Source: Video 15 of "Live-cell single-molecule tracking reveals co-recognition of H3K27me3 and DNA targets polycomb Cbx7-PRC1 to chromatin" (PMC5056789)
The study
The authors track single molecules of Polycomb Cbx proteins (Cbx2, 4, 6, 7 and 8) in living mouse embryonic stem cells, wild type or lacking chosen Polycomb genes, to ask how these proteins are targeted to chromatin.

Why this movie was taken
It is one of a set filming each Cbx protein in Ezh2 knockout cells. Ezh2 is the catalytic subunit of PRC2, which places the histone mark H3K27me3. Here the cells stably express HaloTag-Cbx4 at basal level (no doxycycline), sparsely labelled with the dye JF549 HaloTag ligand; spots are individual labelled molecules, shown in green (display colour). Inclined (HILO) illumination, one focal plane, single panel. This is the "fractional" type of recording: 30 ms exposures with no dark interval, 300 frames, printed clock 0 to 8970 ms. Labelled molecules can bleach during imaging. Scale bar 2 µm. No nuclear outline is drawn.

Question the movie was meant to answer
How do single Cbx4 molecules move in cells without Ezh2, and what share of them are stationary or mobile?

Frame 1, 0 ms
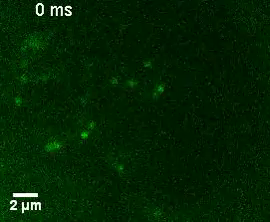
Cbx4 is a subunit of canonical PRC1, the Polycomb complex that compacts chromatin and helps keep developmental genes silent in embryonic stem cells. In the standard model, PRC2 writes H3K27me3 through Ezh2, and the Cbx chromodomain reads that mark and anchors PRC1, while other contacts, with DNA, RNA or partner subunits, may also hold it. Cbx4 molecules should therefore alternate between diffusing through the nucleoplasm and pausing on chromatin. Removing Ezh2 tests how much of that pausing depends on its methylation, though Ezh1 can probably supply some H3K27me3 in its absence.

At this first exposure, sparse labelling reveals roughly a dozen HaloTag-Cbx4 signals, a small sample of the total pool. Several are compact, including one of a close pair near the middle of the labelled region, as expected for molecules that moved little in 30 ms and so are candidates for chromatin binding. Others are faint or spread out, and a patch beside that pair is over 1 µm long; these could be diffusing molecules, neighbours that overlap, or molecules out of focus. The spots probably lie in one or more nuclei, but without an outline their borders are uncertain. One frame cannot separate bound from mobile Cbx4; persistence in place over the next exposures will.

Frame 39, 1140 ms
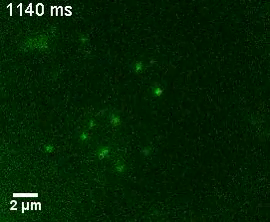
Without Ezh2, some Cbx4 molecules still appear to hold onto chromatin while others keep moving. Four compact signals, the close pair and two neighbours, stay within about 0.2 µm of their starting points for over a second. Freely diffusing nuclear protein would normally leave such a spot within tens of milliseconds, so stable binding is the likeliest explanation; the small residual jitter probably combines localisation error and chromatin motion. Residual Ezh1-dependent H3K27me3, or contacts with DNA, RNA or PRC1 partners, could provide the anchor, but this movie cannot tell them apart.

Around them, other Cbx4 molecules appear and vanish within a few hundred milliseconds, as expected if they diffuse through the focal plane or bind briefly, though bleaching could end some. The bright spot farthest from the pair at the start resembles one there now, but it was missing at several points between, so it is not evidence of one long-held molecule. The elongated patch beside the pair is now clearer: one signal stayed at its outer end, so the patch probably included a second, transient molecule.

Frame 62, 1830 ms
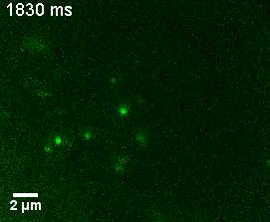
Some Cbx4 stays held for nearly two seconds without Ezh2, while the rest of the visible pool turns over around it. The outer neighbour of the close pair and one member of the pair persist, and the second neighbour remains visible but is now blurred, perhaps overlapped by a passing molecule. The pair's other member, in place until 1710 ms, is gone in the next exposure without dimming first; it may have unbound, left focus or bleached. Its remaining partner has crept by roughly 0.3 µm while that member stayed still, so stage drift is unlikely; local chromatin motion or replacement by another molecule could explain it.

A fifth Cbx4 signal, on the far side from the pair, held its position from 1140 to 1590 ms and vanished by 1620 ms, consistent with a shorter binding event. Between it and the pair, the brightest molecule stays within about 0.4 µm from 1200 to 1440 ms, another candidate for brief binding, and the bright signals that follow are over 1 µm away. A newer bright signal about 1 µm from the outer neighbour has shifted only about 0.1 to 0.2 µm per exposure since 1770 ms, so it may be a new capture; only later exposures can tell.

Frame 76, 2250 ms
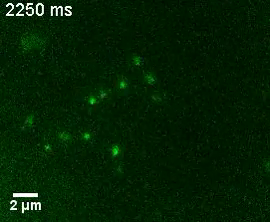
Cbx4 without Ezh2 again splits into a few long holds and a fast-exchanging majority. Two molecules, the outer neighbour and the surviving pair member, have now stayed near their sites for over two seconds. The survivor's earlier creep has not continued, which fits locally constrained chromatin motion, though replacement remains possible. At the second neighbour's site a faint signal lingers, so that molecule may be bound but slightly out of focus.

The bright arrival beside the outer neighbour was gone within 60 ms, so it was probably a passing molecule rather than a stable capture, barring bleaching. Elsewhere two close Cbx4 signals appeared by 1890 ms. One kept its place until about 2100 ms, while the other became a smear by 2040 ms, as if released and moving during the exposure. Both sites are now empty, suggesting short binding events.

The cluster of compact signals on the far side has mostly just appeared. One exposure cannot show whether these molecules are bound, so their number is not evidence of increased binding.

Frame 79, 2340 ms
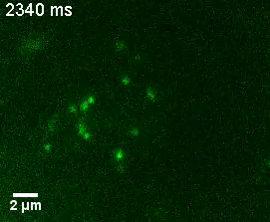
Cbx4 is still sorting into slow and fast molecules without Ezh2, and these 90 ms mainly show the fast side. At least two compact signals stay within about 0.1 µm of their positions through every exposure, less movement than free diffusion would usually allow, so they are probably held on chromatin. One of them is the surviving pair member, now held for about 2.3 s, and the outer neighbour also remains at its site. Close beside each compact signal, new Cbx4 signals have come into view. One newcomer shifted by roughly 0.4 µm in a single exposure and is now elongated, as expected for a mobile molecule. The curved group they form is therefore probably passing molecules near held ones, not evidence of PRC1 assembling there.

The brightest Cbx4 signal kept its place, broadened, then became compact again about 0.4 µm away. It may have been released and slowed again, or been overlapped and replaced by a neighbour. The far-side molecule farthest from the rest held for at least 60 ms, then nearly vanished, through unbinding, bleaching or loss of focus. A new signal over 1 µm away cannot be linked to it.

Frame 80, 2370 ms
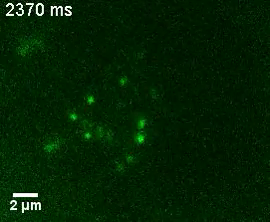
Over a single 30 ms exposure, Cbx4's held and mobile molecules separate clearly without Ezh2. The two compact signals in the curved group stay within about 0.1 µm of their positions, while both newcomers beside them have left. This supports the reading of that group as passing molecules near chromatin-held ones, rather than PRC1 assembling. Faint, spread signals now lie next to one held molecule, and the departing newcomer may be among them, blurred by moving during the exposure.

The brightest Cbx4 signal has left its site, so its recent hold was brief, or it bleached. Two bright signals have appeared roughly 2 µm or more away, probably too far for it to have diffused in this time; they are more likely molecules that entered focus or moved in from nearer by. Their compactness suggests slow movement for this exposure only. On the side away from the curved group, another molecule shifted only about 0.2 µm, so it may be bound, whereas its neighbour nearly vanished.

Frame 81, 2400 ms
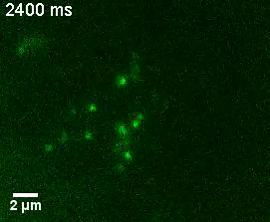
Without Ezh2, Cbx4 again shows mostly its mobile side, with only a few molecules likely to be held through this exposure. In the curved group, the molecule next to the spread signals stays within about 0.1 µm of its position, consistent with chromatin binding. The other two compact signals do not keep their places: one nearly vanishes, and the nearest candidate for the other lies about 0.6 µm away. At least one apparent hold there has therefore ended, by unbinding, bleaching or loss of focus.

The two bright recent arrivals were not stably captured. One site is empty, and the signals closest to the other are about 0.5 µm off, a step diffusing Cbx4 could make in 30 ms. An elongated signal nearby is probably a molecule moving during exposure, but its origin is uncertain.

The molecule nearest the top of the group stayed within about 0.1 µm while brightening and broadening; it may be held and better focused, or overlapped by another Cbx4.

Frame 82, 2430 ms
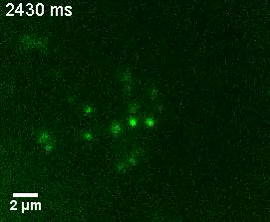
Without Ezh2, Cbx4 shows a graded range of movement over this exposure, around three holds that date from the start of the recording. The surviving pair member, in the middle of the field, and the outer neighbour, now beside a newly visible signal, each stay within about 0.1 µm of their places. The second neighbour is faint but also still at its site. Each has been there in nearly every exposure, so chromatin binding for about 2.4 s is likely, if each is one molecule.

Between held and passing molecules, several compact signals have near matches 0.3 to 0.5 µm away. If each match is the same molecule, these Cbx4 molecules are moving slowly, perhaps touching chromatin repeatedly; exchange between neighbours could look the same.

The brightest, broad signal of the last exposure is gone, leaving only faint, spread signal about 0.5 µm away. Its molecule may have been released and blurred by moving, or bleached or left focus. A compact arrival about 0.9 µm from the nearest earlier signal is probably mobile Cbx4, but its origin is uncertain.

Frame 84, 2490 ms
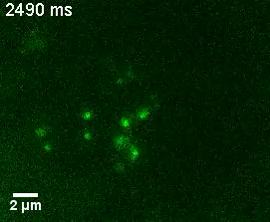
Without Ezh2, the Cbx4 molecules held since the start remain in place through all three exposures, while others move, slow or pass through. One is the outer neighbour at the edge of the group; another is the surviving pair member, now the dimmer of two signals close together. Both stay within about 0.1 µm of their positions over this interval and have been followed since the first exposure, so their holds now reach about 2.5 s if each is one molecule. The faint second neighbour is still there too.

The survivor's new partner elongates about 0.8 µm from its earlier place, then becomes compact after shifting partway back, so it is probably mobile Cbx4 or an exchange of molecules. In the central cluster, two signals appear to change behaviour in opposite ways. One moves less than 0.2 µm, then about 0.5 µm, as if released. Another reappears about 0.9 µm away and then barely moves, a possible capture if it is the same molecule. A broad signal lasts one exposure and is gone from its site, probably passing through focus.

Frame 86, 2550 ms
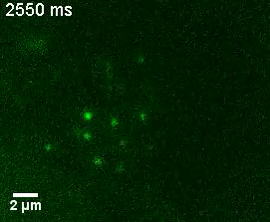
Without Ezh2, a small held set of Cbx4 molecules now stands out because several mobile neighbours have left. The outer neighbour stays within about 0.1 µm while the passing signal beside it vanishes, and the surviving pair member also keeps its place, so both holds now reach about 2.5 s; the faint second neighbour persists as well. The brighter molecule next to the survivor has become still only since 2490 ms. Chromatin binding is likely for all of them, but the newcomer's is short so far.

In the central cluster, the broad signal and its elongated neighbour disappear within one exposure, suggesting release, diffusion out of focus or bleaching. Another signal moves about 0.6 µm, then 0.4 µm, if it is the same molecule, consistent with slow diffusion or repeated brief contacts. A fourth stays put for 30 ms, then dims and shifts about 0.2 µm, so it may still be bound.

A new compact signal appears on the cluster's outskirts; its binding state cannot yet be judged.

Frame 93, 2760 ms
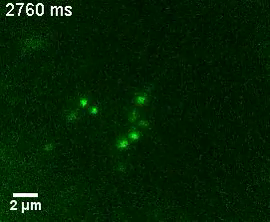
Without Ezh2, one of the longest Cbx4 holds ends in this interval: the surviving pair member, in place since the first exposure, is at full brightness at 2580 ms and gone at 2610 ms, after about 2.6 s. So abrupt a loss fits bleaching as well as release. The two outskirts molecules, the outer and second neighbours, stay within about 0.1 µm throughout and so have lasted about 2.8 s. The outer one drops to about half its brightness near 2580 ms, which could be poorer focus or one of two molecules bleaching. An isolated molecule far from the cluster holds from 2520 to 2670 ms, then is gone, a shorter event. The bright molecule next to the lost survivor stays within about 0.2 µm until 2670 ms, then leaves, ending a hold of about 180 ms.

Newer arrivals behave differently. Some shift only 0.2 to 0.5 µm between exposures, as expected for slow diffusion with brief contacts. Another, if it is one molecule, makes steps of about 1 µm, as freely mobile Cbx4 could. The final row of signals formed from these shifting molecules, so it is not evidence of PRC1 assembly.

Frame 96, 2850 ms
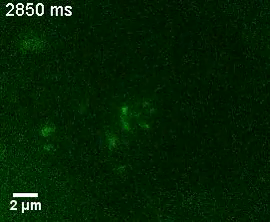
Without Ezh2, mobile Cbx4 dominates this interval: every bright signal present at the start leaves its site, while the two faint molecules on the outskirts remain within about 0.1 µm. These are the outer and second neighbours, present in nearly every exposure since the start, so their holds now reach about 2.85 s if each is one molecule, as expected for stable chromatin binding. Their stability also argues that the other displacements are not stage drift or a general loss of focus.

In the row of signals, one bright Cbx4 molecule stays put until 2790 ms, then its site empties. Another disappears by 2790 ms, while a new bright signal appears beside the first. The nearest matches after that are 0.4 to 0.6 µm apart per exposure, so these molecules are probably diffusing slowly or exchanging.

Between the positions of the compact pair across from the row, one compact signal appears about 0.5 µm from each, then fades. Several signals are now spread or elongated, probably molecules moving during the exposure or out of focus, although bleaching may contribute to the dimming.

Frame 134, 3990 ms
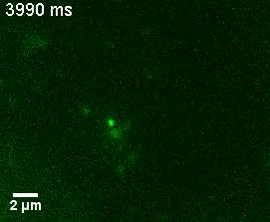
Without Ezh2, the oldest Cbx4 holds begin to run out, while most of the visible pool is replaced within a few hundred milliseconds. The outer neighbour, held since the start, keeps its place until 2970 ms and is gone by 3000 ms, a hold of about 3 s ended by release, bleaching or loss of focus. The second neighbour is faint but stays within about 0.3 µm, so its hold now reaches about 4 s if it is one molecule. A brighter molecule stays within about 0.2 µm from 3030 to 3300 ms, shifts by up to 0.6 µm by 3390 ms and is gone by 3450 ms, as if a shorter hold gave way to slow movement. Another faint one keeps its place from 3600 to 3990 ms.

The earlier row and the compact pair across from it are gone by 3030 ms, leaving only about three clear signals. Several more appear by 3240 and 3600 ms, so still-fluorescent Cbx4 is entering focus; bleaching alone cannot explain the turnover. Most bright signals are too far apart to link. The latest bright neighbours are new positions, not demonstrated captures.

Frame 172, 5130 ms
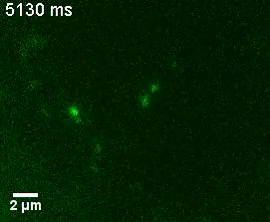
Without Ezh2, the last Cbx4 hold dating from the start ends here. The second neighbour, faint but in place in nearly every exposure, is last seen at 4650 ms, after about 4.6 s; its loss could be release, bleaching or loss of focus. Another faint molecule on the outskirts takes up a place at 4230 ms and keeps it within about 0.2 µm to 5130 ms, consistent with chromatin binding for about 0.9 s. A third, nearer the middle, recurs at its site until about 4.7 s. The brightest molecule at 3990 ms stays still until 4050 ms, then moves off in steps of a few tenths of a micrometre, while its broader neighbour leaves its place within one exposure.

All visible Cbx4 is dim at 4560 ms, yet bright signals return by 4650 ms, and several compact ones by 4950 ms. Fluorescent molecules are therefore still entering focus, and the lull was probably chance turnover in a small labelled sample. Broad signals farther out are probably mobile or out-of-focus molecules. The signal that is brightest now has stayed within about 0.6 µm since 4950 ms, so it is confined or loosely held; its tail is from movement or a second molecule.

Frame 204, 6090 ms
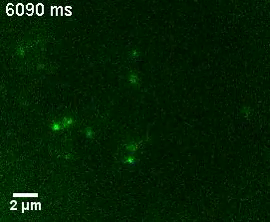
Without Ezh2, some Cbx4 stays confined or held for a few hundred milliseconds, while most of the visible pool turns over. The bright signal with the tail does not leave: signal recurs within about 0.7 µm of it at every exposure but one until 5580 ms, shifting by 0.1 to 0.4 µm at a time, as expected for a loosely held molecule or two taking turns. The faint outskirts molecule from the last interval stays until 5250 ms, completing about 1 s. Nearby, a bright signal settles at 5640 ms, stays within about 0.1 µm until 5910 ms, then reappears 0.5 µm away and stays near there to 6090 ms. That fits binding with a short hop, or replacement.

The close pair leaves its sites by 5280 ms. A broad signal travels about 8 µm from the compact group between 5280 and 6060 ms, mostly in steps of under 1.5 µm per exposure and with reversals. It is probably one out-of-focus molecule or particle diffusing, so its path does not show directed transport. Few signals remain at 5760 ms, but many return by 6090 ms, so fluorescent Cbx4 is still entering focus. One bright arrival has already kept its place since about 5910 ms.

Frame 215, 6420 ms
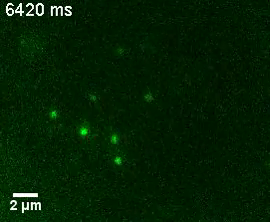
Without Ezh2, at least one Cbx4 molecule is probably held on chromatin for nearly half a second while most of its neighbours turn over. The brighter member of the pair at the edge of the group, in view since about 5910 ms, stays within about 0.5 µm of its place in every exposure until 6390 ms, while its partner leaves within 60 ms. By 6420 ms that site is empty. The nearest compact signal is over 1 µm away and was already visible beside it at 6390 ms, so the held molecule did not simply jump there; it was released and lost from view, bleached or left focus.

Another bright Cbx4 molecule, in the lower part of the group, stays within about 0.1 µm from 6210 to 6300 ms. Signals then recur 0.6 to 0.7 µm apart over successive 60 ms intervals, consistent with release into slow diffusion if they are one molecule. Far from the group, broad or streaked signals recur more than 1 µm apart, suggesting fast, out-of-focus Cbx4. The bright compact signals now present sit at new positions, so their number does not show increased binding.

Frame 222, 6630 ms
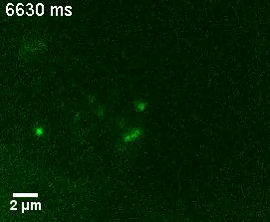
Without Ezh2, two of the bright Cbx4 signals that were new at 6420 ms prove to be short holds, while a third moves in fits and starts. The brightest stays within about 0.1 µm until 6570 ms, when a second signal touches it. By 6600 ms only a broad signal about 0.8 µm away remains, as if the molecule had been released, or had bleached or left focus beside a passing one. The lowest molecule stays within about 0.2 µm until 6540 ms, then its site empties. Both are probably chromatin binding of at least 120 to 150 ms.

The outermost bright molecule travels about 1.8 µm, mixing steps near 0.5 µm with pauses of about 0.1 µm. If it is one molecule, this fits mobile Cbx4 touching chromatin only briefly. The final elongated signal is probably a moving molecule or two neighbours.

The broad patch far from the group has kept its place since the first exposure and only slowly fades, so it is not a diffusing Cbx4 molecule; fixed background or out-of-focus fluorescence is likelier, and it says nothing about binding.

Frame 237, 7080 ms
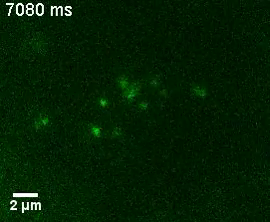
Without Ezh2, one Cbx4 molecule is probably held on chromatin for about 300 ms while most others exchange. It brightens by 6720 ms, in the middle of the field, where a fainter signal had recurred since 6420 ms, and stays within about 0.4 µm in every exposure until 7050 ms. By 7080 ms the nearest compact signal is about 0.5 µm away, as expected for release into slow movement, or replacement.

The bright, isolated Cbx4 signal shifts by 0.1 to 0.7 µm between exposures, yet is found within an area about 1 µm across for the whole interval. If it is one molecule, it is neither firmly anchored nor freely diffusing; confinement or repeated brief contacts could explain this.

The compact signal above the elongated one holds until 6720 ms and is gone by 6780 ms. The elongated signal gives way to one compact and one faint signal, favouring two neighbours. Broad signals about 1.9 µm apart over 60 ms could be one fast molecule. Few signals remain at 6930 ms, but many appear by 7080 ms, mostly at new positions not yet shown to be binding sites.

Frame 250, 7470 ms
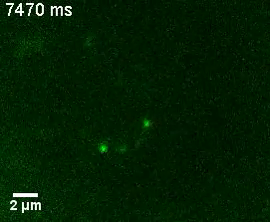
Without Ezh2, most Cbx4 molecules newly seen at 7080 ms were not stably captured, as expected for diffusion through focus or very brief contacts. By 7140 ms only one bright compact signal remains within about 0.2 µm of its place, close to where the mid-field molecule had been held. At 7200 ms it is dimmer and about 0.4 µm away, and at 7260 ms the nearest signal is another 0.8 µm off. If this is one molecule, its hold loosened into slow and then freer movement; replacement could look the same. Signals line up over more than 4 µm at 7170 ms and have dispersed 30 ms later. That is too far for one molecule to sweep in an exposure, so several probably met by chance.

After 7260 ms, few Cbx4 molecules are visible. One signal jumps about 0.9 µm and broadens between 7380 and 7410 ms, then is compact and within about 0.2 µm to 7470 ms, a possible brief capture if it is one molecule. A faint outlying signal recurs within about 0.3 µm from 7200 to 7350 ms, so it may be bound.

A bright new signal at 7470 ms shows that fluorescent Cbx4 still enters focus, so bleaching alone does not explain the lull.

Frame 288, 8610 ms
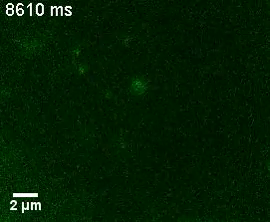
Without Ezh2, Cbx4 exchanges rapidly here, but several molecules pause for 120 to 180 ms, as expected for brief binding. Every bright signal seen at 7470 ms has left its site by 7650 ms. One molecule then stays within about 0.2 µm from 7830 to 7950 ms, another at the group's edge from 7950 to 8100 ms, and at least three others for 120 to 150 ms between 8310 and 8460 ms. None lasts like the holds seen at the start. Elsewhere, a signal that seems to recur at one place at 8220 and 8430 ms is absent from it between 8280 and 8370 ms, so different molecules, or one that wandered, probably passed through.

Cbx4 signals line up in a row at 7860 ms, and a tight cluster of four stands out among roughly ten signals at 8430 ms. The row has broken up by 8040 ms and the cluster is gone by 8610 ms, so both look like chance meetings of labelled molecules rather than stable PRC1 assemblies. The 8430 ms peak also shows that much Cbx4 was still fluorescent late in the recording, though bleaching may have removed some since. The broad signal now present is probably an out-of-focus or moving molecule.

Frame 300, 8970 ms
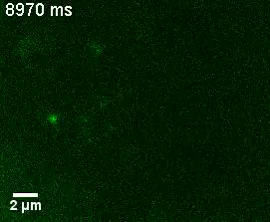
Without Ezh2, one Cbx4 molecule is probably held on chromatin for about 400 ms as the recording ends, while brighter ones move or exchange. This faint molecule, in view since about 8490 ms, stays within about 0.3 µm of its place in every exposure until 8910 ms. At 8940 ms its site is empty, and by 8970 ms a broader signal lies about 1.7 µm away, from release and diffusion or from bleaching and replacement.

The broad signal at 8610 ms leaves its site within 60 ms, as expected for a mobile molecule. Two bright neighbours then separate: one recurs 0.7 to 1 µm apart per 60 ms and fades, while the other pauses, jumps about 0.9 µm and slows again. If each is one molecule, both are mobile, the second perhaps with brief chromatin contacts.

A lone bright Cbx4 signal at a new position closes the movie. Held and mobile Cbx4 coexist to the end without Ezh2, but their shares require tracking of many molecules.

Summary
Cbx4 is a chromatin-reading subunit of canonical PRC1, thought to alternate between diffusing through the nucleoplasm and binding chromatin. Loss of Ezh2 removes PRC2's main H3K27me3-writing enzyme, but in other Ezh2-null mouse embryonic stem cells Ezh1 kept the mark at most target sites and preserved PRC1 recruitment (PMC6459869). In this movie, a few labelled Cbx4 molecules appear held while most exchange. Four compact signals present at the start kept their places for very different times: one pair member until 1710 ms, the other until 2580 ms, the outer neighbour until 2970 ms and the faint second neighbour until about 4650 ms, if each is one molecule. Later holds were shorter, including about 1 s from 4230 ms, about 480 ms ending at 6390 ms, 120 to 150 ms ending near 6570 ms, and about 300 and 400 ms ending near 7050 and 8910 ms. Around them, other Cbx4 molecules shifted 0.3 to 1 µm per exposure or vanished. About ten signals at 8430 ms show that fluorescent Cbx4 was still entering focus late. Rows and clusters of molecules dispersed, so they are not evidence of PRC1 assembly.

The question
The movie answers partly. Cbx4 without Ezh2 shows stationary-like and mobile behaviour, and some molecules move slowly with pauses. The four sites occupied from the first exposure best support holding. The consecutive exposures from 2340 to 2430 ms best show mobility, as bright arrivals leave within 30 to 60 ms while the early-held molecules stay within about 0.1 µm. As a crude index, about 36% of signals have one within 0.2 µm in the next exposure, falling from about 45% in the first half to 23% in the second as the early holds are lost. The same count gives about 53% in the wild-type Cbx4 movie of this set, 48% in the Eed-knockout one and 88% for histone H2A. That direction would fit weaker holding without Ezh2, but it is one recording each, and Eed loss, which should disable PRC2 more fully, does not score lower. Cell-to-cell variation is therefore a real alternative. These are not bound shares: fast molecules blur or leave focus, chance neighbours count, and bleaching mimics release. Shares require fitting displacements from many tracked cells.

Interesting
1. Some Cbx4 molecules are neither fixed nor free. One bright signal wandered within about 1 µm from 6630 to 7080 ms, and others mixed 0.3 to 0.6 µm steps with pauses. A confined state has been fitted for Cbx7 (PMC5970213), and this could be the same, or repeated brief contacts. Confidence is moderate for the slow movement, low for its cause. Faster stroboscopic tracking of wild-type, chromodomain-mutant and DNA-binding-mutant Cbx4 could test it.

2. The early holds outlast almost all later ones. Both pair members vanished within one exposure at full brightness, whereas the outer neighbour fell to about half near 2580 ms before vanishing at 3000 ms. Bleaching could have set these ends, and the half-step could mean two labelled molecules at one site. Confidence is high for the occupancy, low for multiple molecules. Sparser labelling, step analysis and time-lapse imaging with dark intervals would help.

3. The longer-lived pair member's site emptied at 2610 ms, and at 6420 to 6570 ms another bright Cbx4 signal paused about 0.3 to 0.4 µm from it. Cbx4 may revisit favoured chromatin, such as a Polycomb domain, but many molecules cross this region, so chance is plausible. Confidence is low. Comparing binding-site maps with randomised positions, and with co-imaged Ring1b, could test it.

